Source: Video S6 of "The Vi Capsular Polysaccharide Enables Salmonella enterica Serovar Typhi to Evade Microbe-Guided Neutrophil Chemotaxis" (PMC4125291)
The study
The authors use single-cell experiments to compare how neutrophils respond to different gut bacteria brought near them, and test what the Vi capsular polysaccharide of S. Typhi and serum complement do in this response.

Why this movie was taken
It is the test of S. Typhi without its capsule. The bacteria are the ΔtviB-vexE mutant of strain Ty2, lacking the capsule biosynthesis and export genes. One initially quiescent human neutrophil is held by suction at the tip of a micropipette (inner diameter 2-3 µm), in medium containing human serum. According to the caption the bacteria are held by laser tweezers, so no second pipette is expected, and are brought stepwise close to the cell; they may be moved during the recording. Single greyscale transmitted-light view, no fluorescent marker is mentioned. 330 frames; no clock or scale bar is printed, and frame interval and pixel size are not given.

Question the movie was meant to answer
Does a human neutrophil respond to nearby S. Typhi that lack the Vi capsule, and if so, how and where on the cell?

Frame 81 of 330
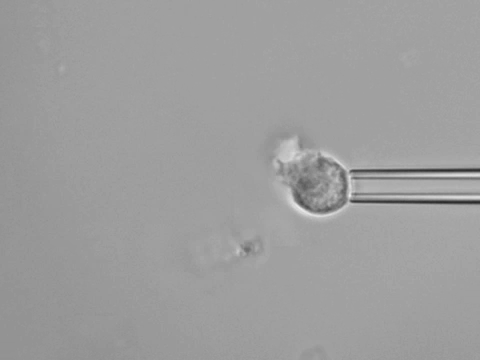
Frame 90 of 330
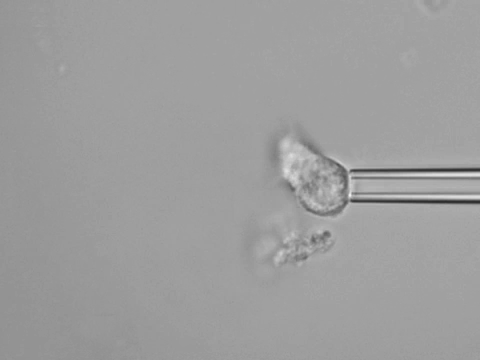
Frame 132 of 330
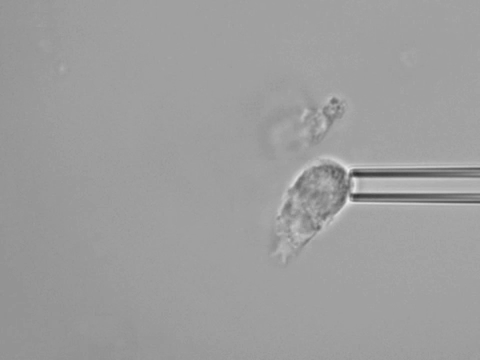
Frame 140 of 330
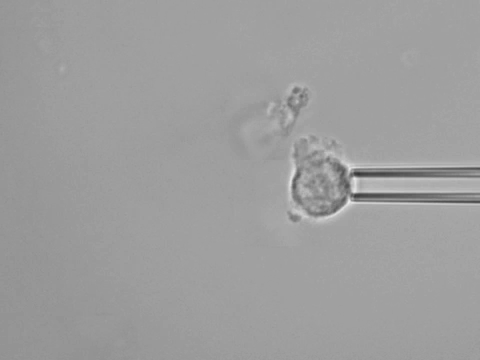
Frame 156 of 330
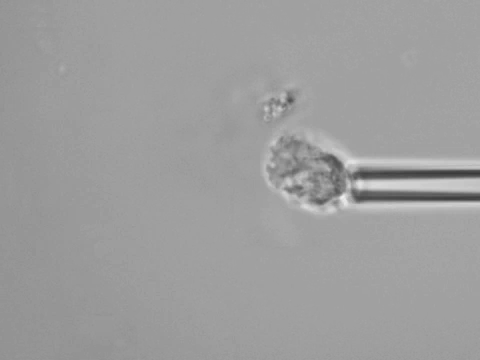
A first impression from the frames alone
Granules enter the pseudopod mainly after the bacteria are taken away. Seen: with the clump nearby, a rounded granular body is often separated from a clear front (69-76, 113, 170-173, 311-320). After the clump is removed or carried elsewhere, the boundary fades and granular cytoplasm fills the protrusion (81-90, 123-132, 179-189, 320-330). Partial exceptions are 217-231, where filling occurs while the clump is drawn back in small steps, and around 283, where granules enter with the clump close by. Inference: falling signal may loosen the dense actin network that excludes granules while rear contraction continues, so filling could mark fading stimulation, not only polarity memory. The notes explained the separate episodes by contraction and did not link them to source removal.

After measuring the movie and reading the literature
Neutrophil body often enters pseudopod as bacteria leave
In two held human neutrophils the granular cell body newly entered the pseudopod after 7 of 12 removals of the bacteria, but about half of all such fillings came without a recent removal, so whether removal causes it is untested.

The first reader proposed that a neutrophil's granular body enters its pseudopod mainly after the bacteria are removed, because fading stimulation loosens an actin barrier. The decisive tests, a source switched off at random times and markers for granules and actin, cannot be run on these movies. The onset count available is not significant: 8 of 17 fillings fell within 10 frames after a large move.

The shape change itself is real. At 119-128 and 178-187 a round, sharply edged body becomes one long cell within a few frames of the clump's departure; after the move at 80 the delay is about eight frames. New filling followed 3 of 5 large moves here and 4 of 7 in S2, with another bacterium: 7 of 12. In two cases filling began before the move, and in three the cell was already scored as filled.

A shuffled, rotated scoring favours an association, but I had already seen the main sequences, so it is only semi-blind. Tiles within 15 frames of a move were filled in 13 of 19, against 8 of 54 elsewhere. Five of those 13 follow a move made when the cell was already filled; without it the count is 8 of 14. Filling from a separated front was more frequent per interval after moves, pooled age-binned p=0.014, with few and dependent intervals. S2's filled-fraction test alone gave p=0.09.

Removal is not required. Filling occurs near 28, 163, 224, 257 and 287 with the clump near or moved only slightly, and the body separates again at 168-172 and 292-293. The operator chooses when to move the bacteria, probably when pseudopods are long, so timing and front age remain entangled.

Brightness is no guide to granules: separated fronts look dark at 164-180 and pale at 304-320. At 88-95 the front shrinks as its edge fades, so this may be resorption; at 121-132 length is kept, which favours forward movement of the body.

My reading is that source loss promotes the end of a separate front, at about even odds against front age with operator timing. C5a decay, actin loosening and contraction are untested.

The source paper reports quick responses to relocation and plots maximum extension. The same method with zymosan already reports retraction of the old pseudopod when the particle moves. What may be new is only the filling step, in two cells; I did not find it in the passages read or by searches of open papers.

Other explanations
1. Front age with operator timing: the operator moves the bacteria when the pseudopod is near its longest, just when it would fill anyway. For: two fills starting before the move, fills without a move. Against: age-binned p=0.014, but a weak test on few events. About 40%; may act together with the main explanation.
2. Resorption rather than forward flow: the clear front shrinks back onto the body. For: 88-95, where it shortens as the edge fades. Against: 121-132, where length is kept. May describe about a third of episodes.
3. Focus or tilt: explains pale/dark reversals and jumps at 89, 156-158 and 208; does not explain loss of the waist with body elongation over several frames. About 10%.
4. Trap laser or suction: the laser moves with the bacteria and no pressure is printed on this movie; cannot be tested. About 5%.

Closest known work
Nearest: PMC3551912 (passages opened; same pipette method, zymosan): when the particle is moved the old pseudopod retracts and a new one forms; tip traces, retraction about 32 nm/s. Same trigger; granule position and body shape are not mentioned in the passages read. What is left as new is only the intermediate step, the body entering the front before or during withdrawal, seen after 7 of 12 moves.
PMC4466529 (passages opened; Coccidioides): pseudopod retracts when the particle is moved, within 1-2 min on relocation; no filling in those passages.
PMC4125291 (source, opened): quick response to relocation only.
PMC7725310 and PMC10553818 (not opened, search openings only): pseudopod start/stop and front feedback in other set-ups.
Older two-pipette work on chemoattractant withdrawal is recalled from memory and was not found by the searches.

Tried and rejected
Automatic neck, solidity and aspect measures: the neck measure fails when the clump fuses with the cell mask and misses the internal edge at 83-88, so it did not score filling; the aspect plateau used as evidence comes from frames without fusion. Texture scoring was rejected because contrast reverses with focus. The clump tracker errs near the cell and off screen (e.g. 210, 282-285); small steps were checked by eye. In S1 the tracker locked onto other objects. S2 move times differ by up to 2 frames between checks. An earlier reading that all S2 removals were followed by filling was dropped: it disagreed with the semi-blind score at 55 and left out the move at 265. Not run: independent blind scoring, scoring of S1, S8 and S11.

